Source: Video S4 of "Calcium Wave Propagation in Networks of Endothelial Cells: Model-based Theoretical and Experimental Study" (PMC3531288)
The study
The authors grow human umbilical vein endothelial cells (HUVEC) on plasma-patterned polystyrene dishes, in lines about one cell wide (channels 20–30 µm) or in "T" structures whose three branches meet at a junction, where cells typically form a cluster. They poke chosen cells, film calcium, and compare the recordings with a reaction-diffusion model.

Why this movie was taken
It is the "T" structure with two mechanical stimulations, applied at the same time to cells close to the junction in two separate branches. The two probes (30-gauge syringe needles) are the large tapered shapes entering from left and right. Cells are loaded with Fluo-3 AM (green, brighter when cytosolic calcium rises) and kept in buffer without calcium or magnesium at 37°C. Single panel: the first frame is phase contrast, showing cell outlines; the last is green fluorescence. Fluorescence images were recorded every 1.2 s; no clock or scale bar is visible in the two frames seen, and the playback interval is not stated.

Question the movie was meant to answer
How does calcium behave in the branches and the junction when two cells in separate branches are stimulated together, and which cells respond, if any?

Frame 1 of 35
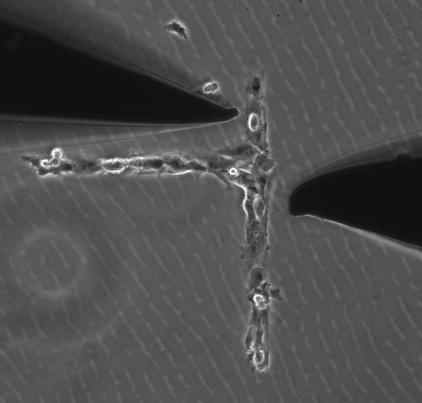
Human umbilical vein endothelial cells are confined here to a T-shaped adhesive pattern, forming strands about one cell wide that meet in a small cluster at the junction. In endothelium generally, poking a cell raises its cytosolic calcium through entry from outside and IP3-driven release from the endoplasmic reticulum. Neighbours can then respond to IP3 or calcium passing through gap junctions, or to ATP released into the medium. With no calcium in this buffer, any rise should come mainly from internal stores. The experiment asks whether signals started in two branches combine at the junction and enter the third, or are diluted among the clustered cells.

The cells have not visibly been poked: one needle tip lies beside the short arm of the crossbar and the other beside the long arm, both near the junction and just clear of the strand. Elongated, flattened cells run nearly continuously along the stem into the cluster, whereas the long arm thins to a pale gap partway out, possibly a weak link for contact-dependent spread. A few rounded, refractile cells are probably poorly attached or dying and may respond poorly. Phase contrast shows this layout but not Fluo-3, so resting calcium remains unknown.

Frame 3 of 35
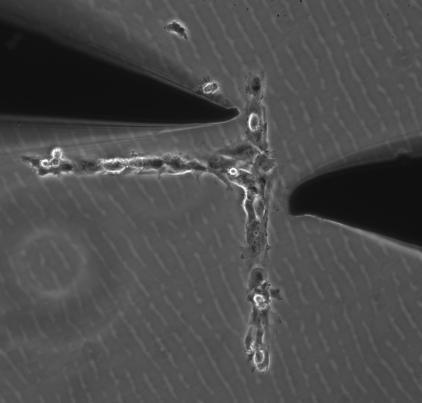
The endothelial network can be read here only as a snapshot of its unpoked layout. The opening frames hold one phase-contrast picture, repeated down to its fine grain, so the unchanged cell outlines and needle positions are not evidence that the cells stayed quiet or untouched. In the snapshot, cells in all three branches and the junction cluster are spread and mostly in contact, and both needle tips lie just clear of the strands. Phase contrast cannot show cytosolic calcium in any case.

The contacts matter because VE-cadherin junctions need extracellular calcium and integrin adhesion needs divalent cations, so this buffer can eventually loosen both. Contacts along the stem and around the junction look intact at this one moment. Whether they are loosening cannot be judged without elapsed time, and outlines alone cannot show whether gap junctions are open.

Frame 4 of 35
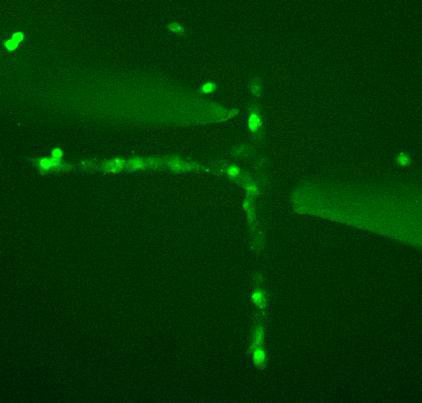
The endothelial cells are now seen through Fluo-3, giving an apparent pre-stimulation baseline: both needle tips remain just clear of the strand. The new signal comes from the switch in imaging mode, so it is not a calcium response. Stem cells glow moderately, while the flattened cells of the junction and the nearby short arm are mostly faint. Rounded cells are brightest, but Fluo-3 is a single-wavelength dye, so thickness and uneven loading could explain this as well as higher resting calcium. Only a rise within the same cell will be informative.

The bright rounded cells have retained cleaved dye, so their membranes are probably largely intact; this weakens my earlier suggestion that they are dying, though not that they are poorly attached. The pale gap in the long arm also lacks signal, supporting a break in cell continuity. Loaded cells beyond it, and isolated ones off the pattern, could help reveal any signal travelling through the medium.

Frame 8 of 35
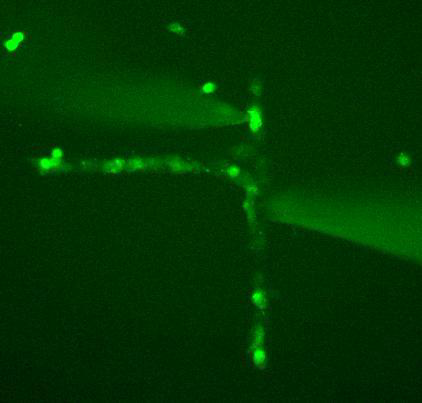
The endothelial cell in the short arm has now been touched, and it may be showing the first response. Its Fluo-3 signal holds steady until the needle arrives, then rises sharply within a single frame in the part of the cell directly under the tip. At this frame rate the direction of any spread inside the cell cannot be seen. Because the change coincides with contact, part of it could be cytoplasm pushed or tilted by the tip, or light scattered from the needle. If it is a true calcium rise, the calcium-free buffer points to store release, probably through mechanically activated phospholipase C and IP3; a membrane tear would admit little calcium here and would be expected to leak dye, whereas the cell stays bright. In HUVEC shaken through a soft gel, removing outside calcium abolished most responses [PMC3203865], so a direct poke may engage the stores in another way or simply be a stronger stimulus.

The second needle has advanced almost to the long arm, but cells there show no clear deformation or brightening, so the paired stimulus is not yet evident. The junction cluster and stem also remain at baseline, so no signal has visibly spread to neighbours.

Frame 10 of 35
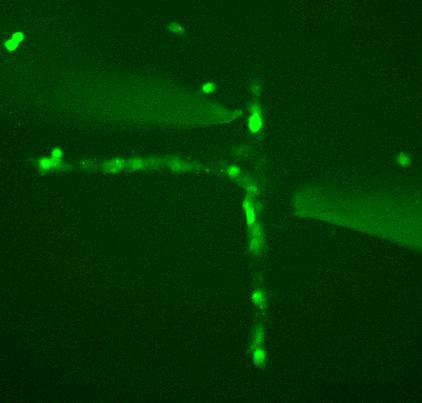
Both poked branches now appear to be releasing stored calcium. The short-arm endothelial cell stays bright after its needle withdraws, so scatter from the tip and contact distortion no longer explain its Fluo-3 signal well, and a true calcium rise is more likely.

In the long arm, the second needle has pulled back, leaving a faint trace of its earlier position at the strand. The previously dim stretch nearest that position brightens first, then the segment toward the junction rises more sharply one frame later. The order suggests calcium release spreading toward the junction, probably by IP3 through gap junctions or by locally released ATP. Direct contact with both segments, or a wave within one long cell, remains possible because cell borders are unclear. The dim stretch clearly held usable dye, so its faintness partly reflected low resting calcium.

The junction cells and stem show no clear rise, nor do the cells beyond the long-arm gap or the isolated cells, so the responses remain local and have not visibly met.

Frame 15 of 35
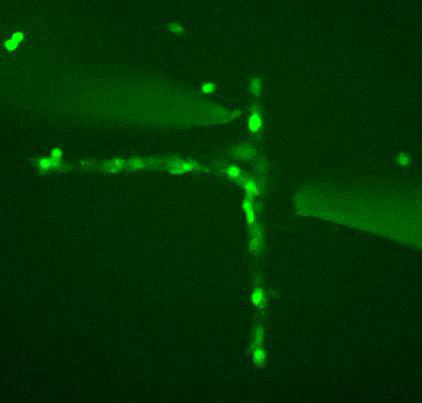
Stored calcium is now being released in the junction cells and then in the stem, so the unpoked third branch has been recruited. The stretch of long arm bordering the junction brightens first, followed within about a frame by the flattened cluster cells and the outer short-arm cell. The first stem cell rises one to two frames after the cluster, first at its junction-facing end and then away from it. This order fits a wave regenerated cell by cell, probably by IP3 through gap junctions with calcium-induced release. The cluster passed the signal on with little added delay. The wave seems to have come mainly from the long arm: the stretch between the poked short-arm cell and the cluster barely brightens, and no earlier rise crosses it. Whether one branch alone would have sufficed cannot be told here.

Beyond the long-arm gap, a rounded cell brightens at about the same time as the cluster, just before the stem, and a faint neighbour off the strand follows. This favours some released ATP, or an unseen thin contact, although isolated cells remain unchanged. Part of the poked short-arm cell is already dimming, consistent with calcium being pumped back into stores or out of the cell.

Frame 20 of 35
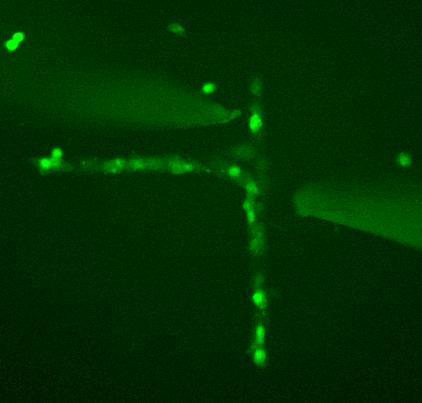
The endothelial network is now recovering where calcium rose first, while the response still advances, weakly, in the stem and toward the far end of the long arm. The flattened junction cells, the adjoining long-arm stretch and the outer short-arm cell have lost about half of their Fluo-3 rise by the middle of this interval, consistent with SERCA refilling the stores and plasma-membrane pumps exporting calcium. Export cannot be replaced from this buffer, so stores may end up partly depleted.

In the stem, the first cell softens as the next stretch outward rises by roughly a tenth, four to five frames (about 5 to 6 s) after it. The wave therefore continues past the first stem cell, but later and much more weakly than it crossed the junction. Cells further out and the outermost clump show no clear rise, although already bright cells could hide a small one.

Past the long-arm gap, a narrow cell further out brightens over about three frames and peaks, and the faint cell beside the gap climbs slowly. The signal therefore did reach cells beyond the gap, but not in strict order of distance, since the rounded cell further out rose before this nearer faint one. That fits locally released ATP with differing cell sensitivity at least as well as a thin contact; the isolated cells, which do not rise, give no support to a strong, broad ATP wave.

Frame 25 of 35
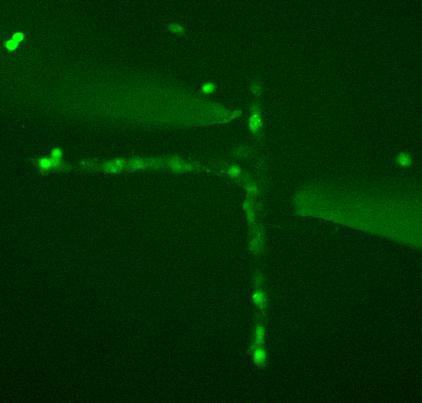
The endothelial network is now clearing calcium almost everywhere it rose, and no further cell on the strands is clearly recruited. The flattened junction cells and the stem return to about their pre-poke Fluo-3 level, judged against cells that never responded. That comparison is needed because unresponsive cells and the empty background also fade slowly, so some loss of brightness comes from bleaching or falling illumination; the responders fall much faster, which supports real calcium removal. The poked outer part of the long arm lags, still about a third above its resting level although it was among the first to rise, so recovery does not simply follow the order of activation.

Past the long-arm gap, the narrow cell has lost more than half of its rise, so the outward spread seems to have ended there. The outer stem clump still shows no clear rise. An isolated cell off the pattern, beside the long-arm needle, brightens slightly over the last few frames against the general fading, a hint that a little ATP may have reached it through the medium.

Most cells rose within one to a few frames but took about five to seven to lose half of that rise, as expected if IP3 receptors release calcium quickly and pumps remove it slowly. No second wave appears; IP3 breakdown, receptor inactivation and partly emptied stores could all contribute, and the movie cannot separate them.

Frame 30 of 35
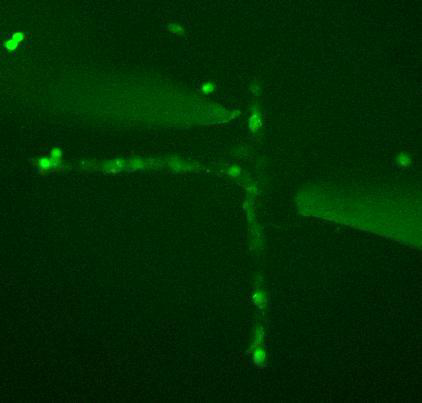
The endothelial network is completing its return toward rest, and the cells that responded last have joined it. Past the long-arm gap, the narrow outer cell is back to its pre-poke Fluo-3 level, judged against unresponsive cells, and the faint cell beside the gap is nearly so. A rise followed by a fall within one cell supports a real calcium transient there, and so a signal that crossed the gap, though not whether ATP or an unseen contact carried it. The isolated cell beside the long-arm needle also falls from its small rise, so its change was probably a weak, late transient too.

The poked outer part of the long arm drops further, then levels off above its resting level. The rest of the long arm, the junction and the stem now dim only about as fast as unresponsive cells and background, so that remaining loss is mostly bleaching or falling light and not calcium removal. No strand cell rises again although both needles remain nearby but clear of the strands. The paired pokes have therefore produced a single passing response so far, with no visible oscillation or re-excitation at the junction.

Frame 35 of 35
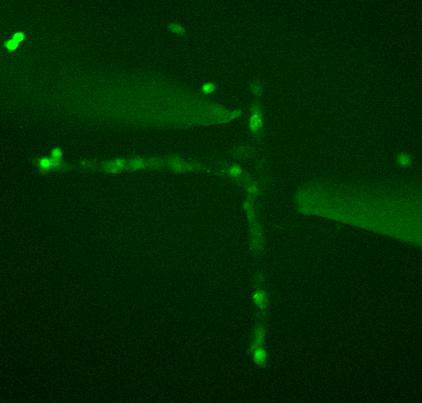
The endothelial network has essentially finished recovering, and no cell fires again. Junction cells, stem and the cells past the gap dim only as slowly as unresponsive cells and background, which points to bleaching or falling light and not to continuing calcium removal. The two poked sites are the exception: the outer long-arm stretch and the contact side of the short-arm cell hold steady about 15 to 20 per cent above their own resting level once that general fading is allowed for. Calcium there may remain slightly raised, or the poke may have changed the cells' shape or thickness.

Over the whole movie, calcium rose in both poked branches, then in the junction cluster and the inner part of the unpoked stem, with smaller responses beyond the gap and probably in one isolated cell. The stem's outer clump and the other isolated cells showed no clear rise. Internal stores were therefore probably enough to carry one wave through the junction. Whether the two signals had to add there would need single-poke recordings of the same network, and the absence of a second wave does not separate receptor inactivation from store depletion.

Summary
HUVEC on this T pattern can pass a mechanical stimulus along as a calcium signal. With no calcium in the buffer, the rise probably comes from endoplasmic reticulum stores, through IP3 receptors. Frames 1–3 hold one still picture of the layout, and frame 4 gives a Fluo-3 baseline. The short-arm cell brightens on contact in frame 8. The long arm responds in frames 9–10, and its rise moves toward the junction. The junction cells brighten in frames 11–12, the first stem cell one to two frames later, and the next stem stretch weakly around frames 17–19. Beyond the long-arm gap, a rounded cell responds by frames 12–13 and a narrow outer cell in frames 17–20. Most cells lose half their rise within about five to seven frames, and nearly all unpoked cells are near their pre-poke level by frames 25–30, judged against unresponsive cells, because the whole field fades by about a quarter. No second wave appears. If each movie frame is one 1.2 s recording, the signal went from first contact to the stem in about 6 s, and most responders half-recovered in 6–8 s.

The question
The movie answers this partly. Calcium rose in both poked branches (frames 8–10), the junction cluster (frames 11–12), the inner part of the unpoked stem (frames 12–19) and, beyond the long-arm gap, in a few cells (frames 12–20). The outer stem clump showed no clear response. The responding regions then recovered without oscillating, leaving only the two poked sites slightly raised. So the junction passed a signal into the third branch. The long arm probably led: its border rose just before the cluster, while the stretch between the poked short-arm cell and the cluster barely changed. The movie cannot show whether both pokes were needed. In the paper's single-poke T recording (Video S3), the cluster beside the poke also responds, but clear rises in the other two branches appear only about 13 or more frames after contact, against four to five here for the stem. That is one different network poked right beside its cluster, so it only suggests that two pokes help. Faint cell borders prevent an exact count of responders.

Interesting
1. The signal apparently crossed a gap in the long arm, and not in order of distance: a rounded cell rises by frames 12–13, a fainter cell nearer the gap climbs slowly to frame 19, and a narrow outer cell peaks at frame 20. An isolated cell near the long-arm needle rises slightly in frames 23–27, then falls. Released ATP could explain all of these, as could a thin contact for the strand cells. In other endothelium, injury waves pass the first ring of neighbours by extracellular ATP [PMC13738708]. Confidence is high that the strand cells responded, and low to moderate for the isolated cell. Test with apyrase, flow, gap-junction blockers and a membrane dye.

2. The stem wave slows and shrinks: the first cell rises by about half, the next stretch by about a tenth some five frames later, and nothing clear follows. IP3 may be diluted, or regeneration may fail. Confidence is moderate, since bright cells could hide small rises. Test with single versus paired pokes in one network, a ratiometric dye and uncaged IP3.

3. Both poked sites level off about 15–20 per cent above rest, after allowing for general fading, while unpoked responders return to about baseline or below. Slow pumping, membrane damage or a change in cell shape could explain this. Confidence is moderate. Test with longer imaging, propidium iodide, a calcium-insensitive dye and SERCA or PMCA inhibition.

